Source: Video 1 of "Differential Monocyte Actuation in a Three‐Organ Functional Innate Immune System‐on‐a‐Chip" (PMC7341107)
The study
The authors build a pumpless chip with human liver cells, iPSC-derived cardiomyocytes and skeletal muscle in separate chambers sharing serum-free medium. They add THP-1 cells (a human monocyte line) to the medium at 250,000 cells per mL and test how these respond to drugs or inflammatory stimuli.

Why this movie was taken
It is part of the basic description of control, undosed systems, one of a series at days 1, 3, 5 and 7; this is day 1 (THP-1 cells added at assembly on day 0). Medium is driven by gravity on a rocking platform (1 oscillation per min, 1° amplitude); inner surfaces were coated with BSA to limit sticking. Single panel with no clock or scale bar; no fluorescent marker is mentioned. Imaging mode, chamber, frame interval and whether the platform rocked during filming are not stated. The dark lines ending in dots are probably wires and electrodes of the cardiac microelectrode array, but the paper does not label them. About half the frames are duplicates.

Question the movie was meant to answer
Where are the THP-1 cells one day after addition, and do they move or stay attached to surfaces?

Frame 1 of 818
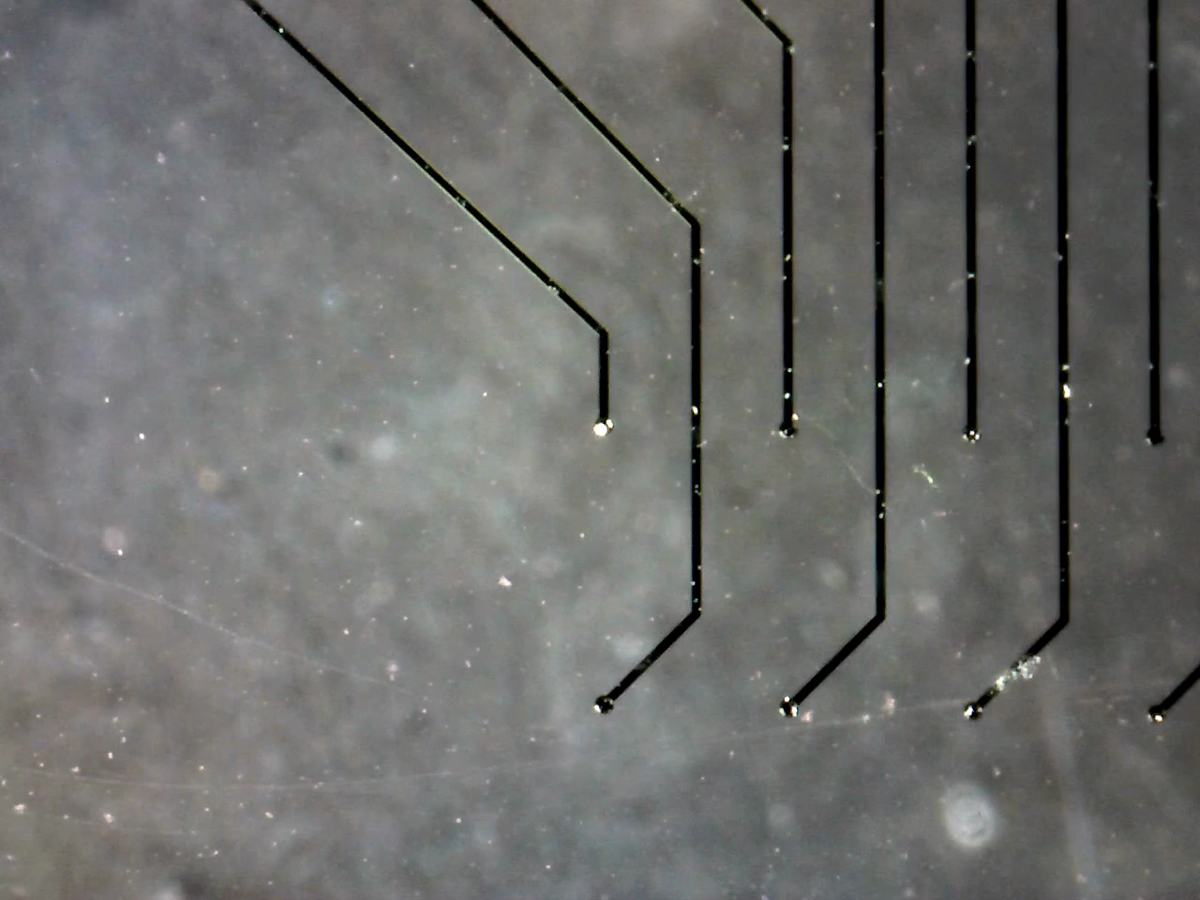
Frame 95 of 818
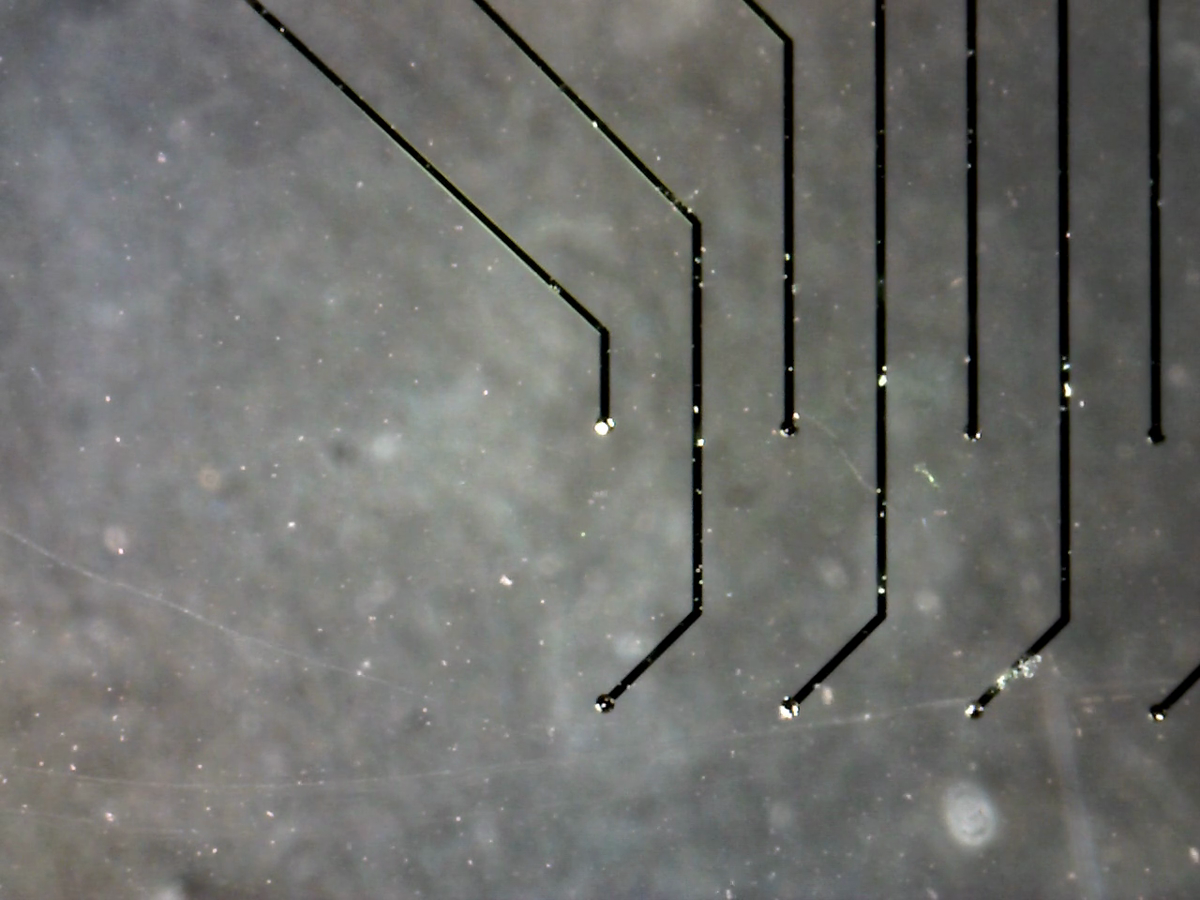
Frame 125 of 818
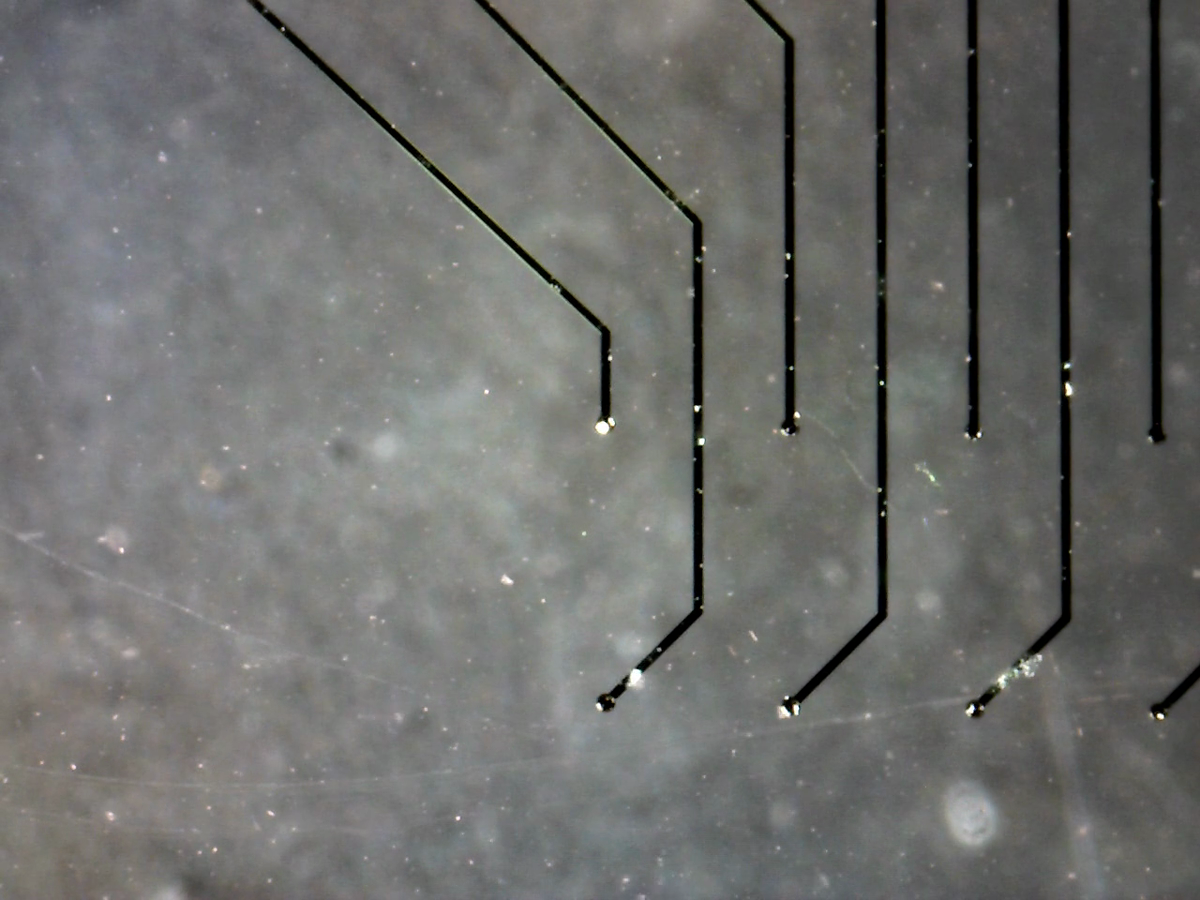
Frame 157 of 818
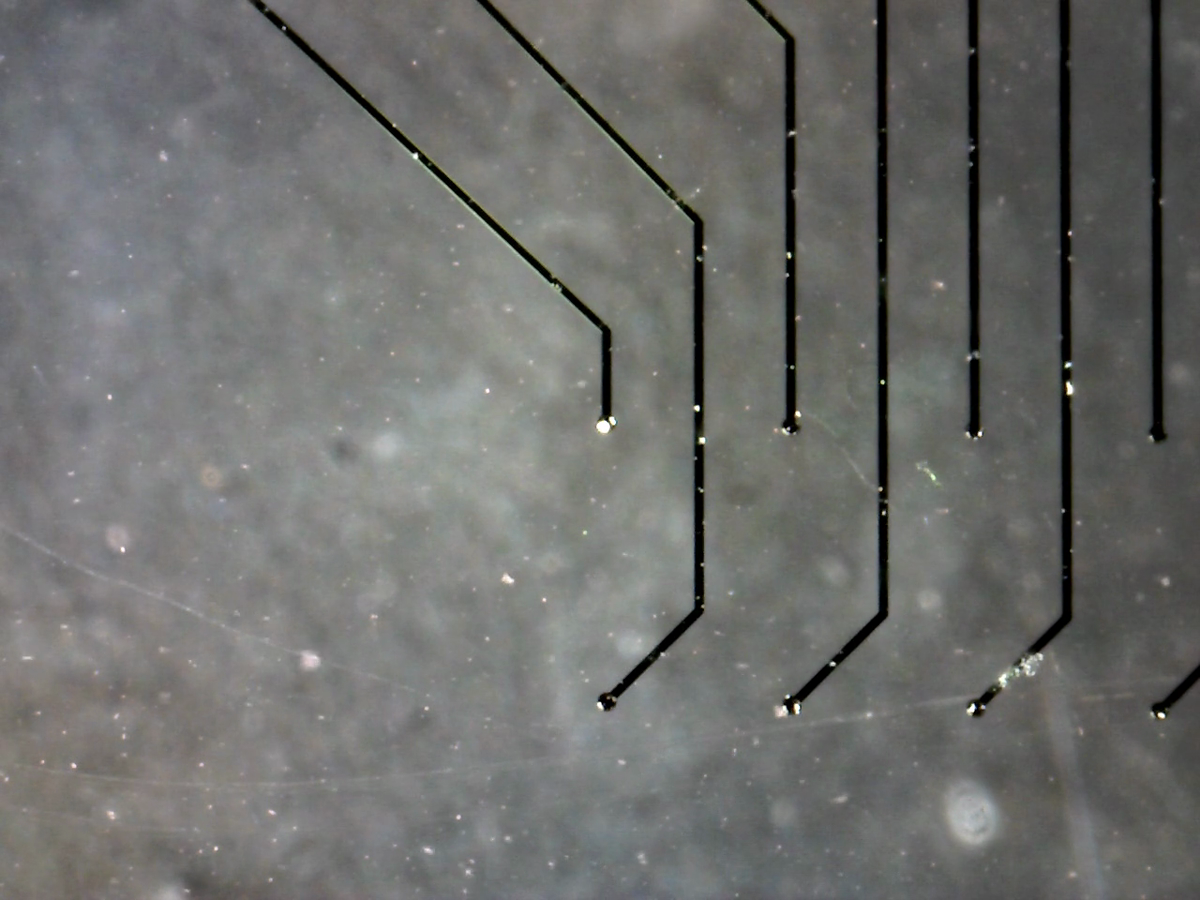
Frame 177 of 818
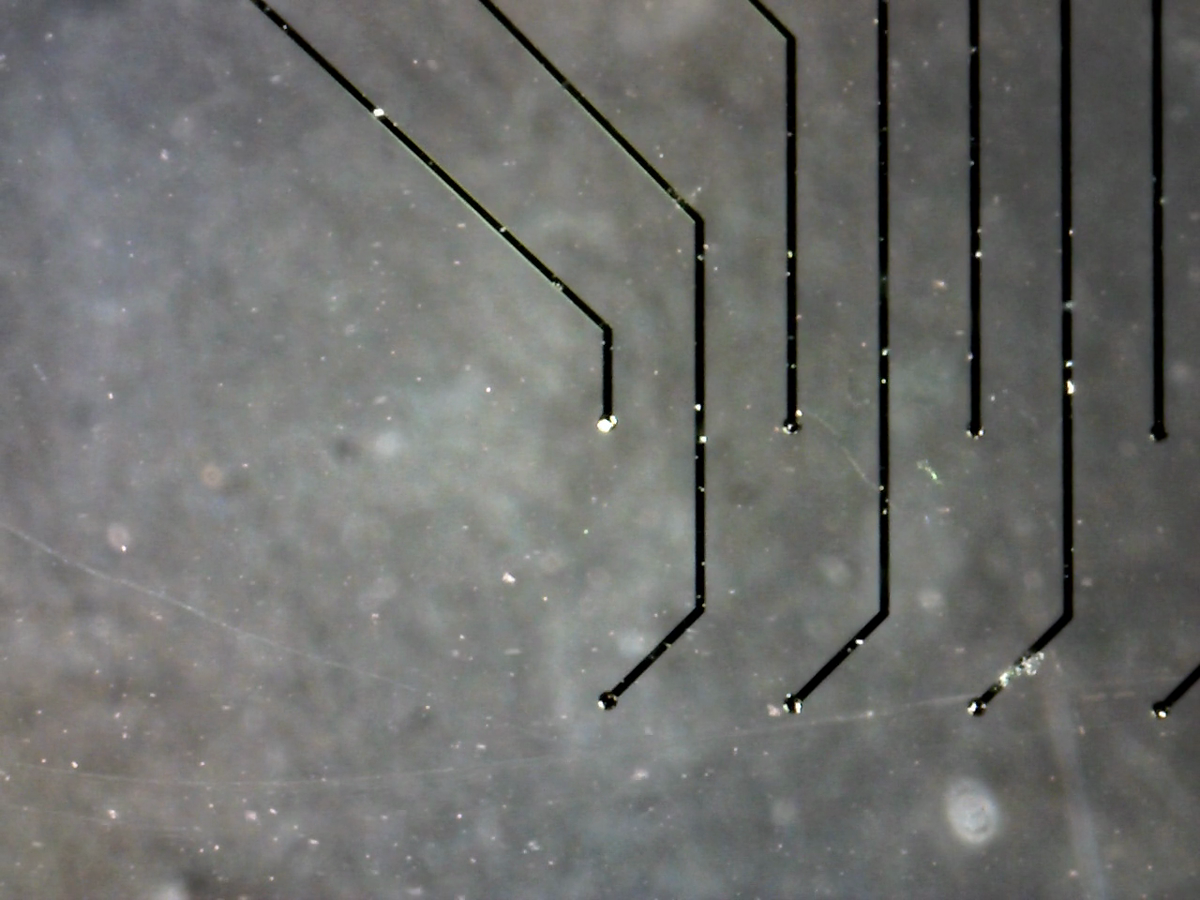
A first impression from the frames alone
A third population: bodies tethered at one point that swing like flags with each reversal. Seen: some bodies neither drift nor stay rigid. They keep their site but lie on the downstream side after each reversal, one switching between a bright spot on metal and a faint streak on the floor. The earlier analysis paired 28 such sites. Inference: each has a point attachment with a free end or a short tether. Candidates are cells on strands of matrix or DNA, rolling-type monocyte contacts, dead-cell remnants or coating fibres. The study's split into moving and attached cells would miss this state.

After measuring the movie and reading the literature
Some anchored bodies flip when flow reverses
In a rocking human organ-chip, bodies at 28 sites stayed in place but shifted to the new downstream side after each reversal of flow; one elongated body visibly swung about a fixed end, while what the bodies are and how the others are held is untested.

Some bodies in this rocking organ-chip are neither adrift nor fixed: they keep their site and shift to the downstream side after each flow reversal. That is seen. How they are held, and what they are, could not be tested: no strand is resolved, nothing is stained, and there is no THP-free movie.

Drifting particles reverse at frames ~40, ~340 and ~610. The field also drifts up to 7 px with the platform, which could fake swinging. I therefore registered frames and compared opposite flows at matched tilt. At 28 sites a body had one position in both leftward periods and another in the rightward one; 28 of 28 shifts were downstream. Swapped labels gave 1 and 2 pairs. The number depends on threshold (13-39). Among 392 floor spots, 44 moved over 1 px downstream and 6 upstream, an excess near 10%, or 5% at 2 px. The 34 wire spots as a group show no clear excess (4 against 1), so the 'wire edge' part rests on individual sites such as 442,698.

Timing fits drag: 82 of 83 crossings follow reversal, by medians of 15-26 frames, at times differing between sites; some snap, others move smoothly. Lighting or parallax should act on all spots together, though changing reflection may enhance contrast on metal. Delays did not repeat significantly site by site.

Only 1 of 28 sites shows a resolved pivot: an elongated body sweeping from 38° through 97° to 157° about one end, and back at later reversals. It looks less like a round monocyte than a fibre, clump or debris. At the other sites a shift of about one body width fits equally a short tether or a cell rocking on a sticky patch.

Day 3 repeats it in at most 14 of 17 pairs, with 2 opposed and 1 neutral. Days 5 and 7 contain no reversal and are untestable.

The paper passages read report free recirculation and minimal adhesion, not this behaviour. I viewed Figs 1, 2 and 4. Fig 4 shows more round bodies with THP-1 than without, which favours THP-1 for the round ones, by inference.

The nearest opened paper shows parasites on nanotubules dragged by flow and returning when it stops; leukocyte and THP-1 tethers are also known. The mechanics are ordinary. What remains new is the setting and the counts, within a limited search. High-magnification imaging of labelled cells through reversal, with viability and DNA stains and THP-free chips, would decide it.

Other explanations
1) Unrelated particles in the paired positions: ~0.02. Against: 28 pairs versus 1 and 2 null pairs, and continuous occupancy in kymographs. For: one Video 2 pair (586,737) looks like a passing capture.
2) Tilt-dependent lighting, parallax or registration error as main cause: ~0.04. For: field drifts ~7 px with tilt, and brightness on metal changes strongly. Against: tilt-matched epochs, most spots still, asynchronous switches. Lighting may exaggerate the bright/faint change at wire sites.
3) Rocking on a sticky patch or broad contact: ~0.45 within the real effect. For: shift about one body width. Against: the one resolved pivot. Not separable at the other 27 sites.
4) Active or receptor-mediated monocyte contact or membrane tether: ~0.1. For: THP-1 form tethers on VCAM-1. Against: average shear ~0.07 dyn/cm2, bodies return to the same positions. No receptor test possible.
5) Debris, coating fibre or dead-cell strand: ~0.4 as identity. For: elongated shape of the clearest case; viability falls over days (Fig 1b). Against: most sites are round spots. No stain.

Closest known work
Nearest opened: PMC10032539 (passages). T. cruzi held under flow by membrane nanotubules with an anchoring pad, dragged downstream above a shear threshold and returning when flow stops. Same: anchored bodies displaced reversibly by flow. Differs: parasite, resolved filaments, no two-way rocking.
PMC8230032 (passages): neutrophil tethers to ~20 µm, anchor points, threshold force ~35-45 pN. Differs: selectin rolling, resolved tethers.
PMC3656870 (passages): THP-1 membrane tethers on VCAM-1 by AFM. Same cell line; no flow reversal.
PMC4928115 (opening only): neutrophil tether-to-sling transition at 10 dyn/cm2.
PMC5349612 (opening only): rotation of rolling cells by dark-field.
From memory, not found in searches: flow-reversal displacement to measure the lever arm of selectin-tethered leukocytes; an untested lead and, if right, closer than any above.
Left as new: only the setting and the counts, i.e. flow-locked two-position bodies in a passivated rocking organ-chip.

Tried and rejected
Rejected: lighting/tilt as main cause (tilt-matched epochs) and chance pairing (label swap, 1-2 pairs).
Went against the reading or was inconclusive: wire-spot population shows no clear excess (4 against 1, 1 against 1); 6 floor spots moved upstream over 1 px; two paired sites (256,785 and 287,938) lie beside points that the centroid tracker scored as upstream, probably because it caught another part or neighbour (inference); release delays do not repeat significantly by site; 1 of 83 crossings came before reversal. The swingers' mean trace correlates 0.73 with minus drift rate and -0.61 with drift itself, which alone does not separate flow from tilt.
Weak controls: the static group in a check was chosen for stillness. Video 2's first tilt window left empty epochs, redone; its 3 non-downstream pairs are counted above. The automatic fit at 442,698 jumped to a neighbour in several frames, so that site rests on the montage.
Not possible here: strand length, identity, viability, DNA stain, THP-free movie.

